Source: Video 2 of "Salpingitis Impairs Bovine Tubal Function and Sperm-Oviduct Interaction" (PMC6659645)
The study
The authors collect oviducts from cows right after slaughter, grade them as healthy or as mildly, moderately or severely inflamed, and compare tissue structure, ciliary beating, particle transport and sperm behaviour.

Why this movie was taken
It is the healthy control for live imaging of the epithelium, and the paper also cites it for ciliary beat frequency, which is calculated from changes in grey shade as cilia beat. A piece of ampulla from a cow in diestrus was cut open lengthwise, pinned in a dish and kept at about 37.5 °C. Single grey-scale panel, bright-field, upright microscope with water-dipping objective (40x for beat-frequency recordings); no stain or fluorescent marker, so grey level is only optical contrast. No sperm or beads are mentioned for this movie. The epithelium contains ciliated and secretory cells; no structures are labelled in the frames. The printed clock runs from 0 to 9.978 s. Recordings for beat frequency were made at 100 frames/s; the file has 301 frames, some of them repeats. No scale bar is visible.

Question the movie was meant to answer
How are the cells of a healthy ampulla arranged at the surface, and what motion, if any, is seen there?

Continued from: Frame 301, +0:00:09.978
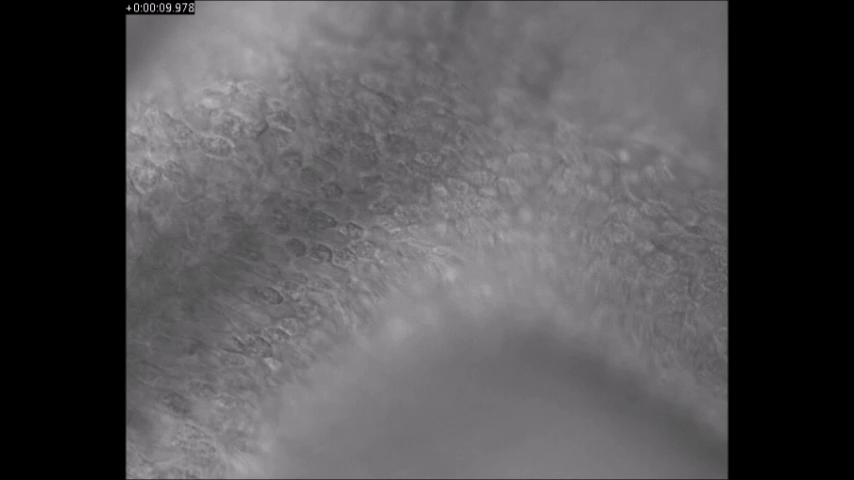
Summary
The oviduct lining works as a joined sheet. Ciliated cells, in other work, beat by ATP-driven dynein to move fluid, eggs and embryos, while secretory cells supply the fluid. In this piece, rounded to oval cells form a continuous mosaic over a curved fold. The rimmed, granular cells of the near flank keep their places and neighbours from 0 to 9.978 s, the sheet shifting by much less than a tenth of a cell. Around and above them, ciliary tufts beat: grey level over individual tufts cycles about 19 to 26 times per second, each site keeping its own rate throughout. At the near flank's upper edge, one tuft cycles at about 20 per second, passing between low and upright postures (4.41–5.27 s and 9.32–9.98 s). Small free bodies cross the field repeatedly (faintly at 0.65 s, then near 2.6, 5.7, 5.9, 7.4, 7.6, 8.3, 9.0, 9.2 and 9.6 s), nearly all along parallel paths across the fold toward or over the deep recess, so the fluid moves one way. The motion persists to the end without visible contraction, lasting drift or cell loss.

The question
The movie answers much of it. Arrangement is fairly clear: closely packed cells form a continuous surface in the focused band, with steady granular cells among beating tufts on both flanks (0, 2.799, 4.168, 7.978 and 9.978 s). No obvious gap opens, but out-of-focus regions cannot be judged, and cell types cannot be assigned without a marker. Rapid, rhythmic surface motion over a fixed sheet is also clear. Its rate fits the 17 to 20 per second averaged in other healthy bovine ampullae (PMC4832340), which makes ciliary beating the firm reading; the rate would be halved only if each stroke darkened a site twice per beat. The file repeats and skips moments of the 100 frames/s recording, so the original remains the better source for exact values. Fluid direction across this fold is seen, but not whether it points toward the uterus, nor whether cilia or a bath current drive it. Stroke direction is not answered. Nor can this healthy piece alone show what inflammation changes.

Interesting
1. Granular, rimmed cells stand out on the near flank, whereas streaks dominate parts of the far flank. Yet rhythmic patches about one or two cells wide lie on both flanks, so the contrast is more likely one of viewing angle than of uneven ciliated cells. Confidence is low to moderate. Refocusing through both flanks, then staining acetylated tubulin and a secretory marker such as PAX8, would test this.

2. Tufts beat at different rates, for example about 20 and 26 per second at two places along the same edge, and their rhythms stay matched over only one or two cell widths. Cells may each set their own pace, with hydrodynamic coupling holding only close neighbours together; a local metachronal wave within that distance is not excluded. Confidence is moderate. Phase maps from unrepeated 100 frames/s data would settle it.

3. Free bodies travel some 30 to 45 cell widths per second over intact epithelium, probably faster than the 127 µm/s reported for beads in bovine ampulla (PMC4832340). Either a bath current adds to ciliary drive or these bodies ride higher in the stream. Their identity, blood cells from dissection or cells shed in diestrus, is uncertain. Rinsing, nuclear and leukocyte staining, a scale bar, and tracking with ciliary beating blocked would separate source and driving force.

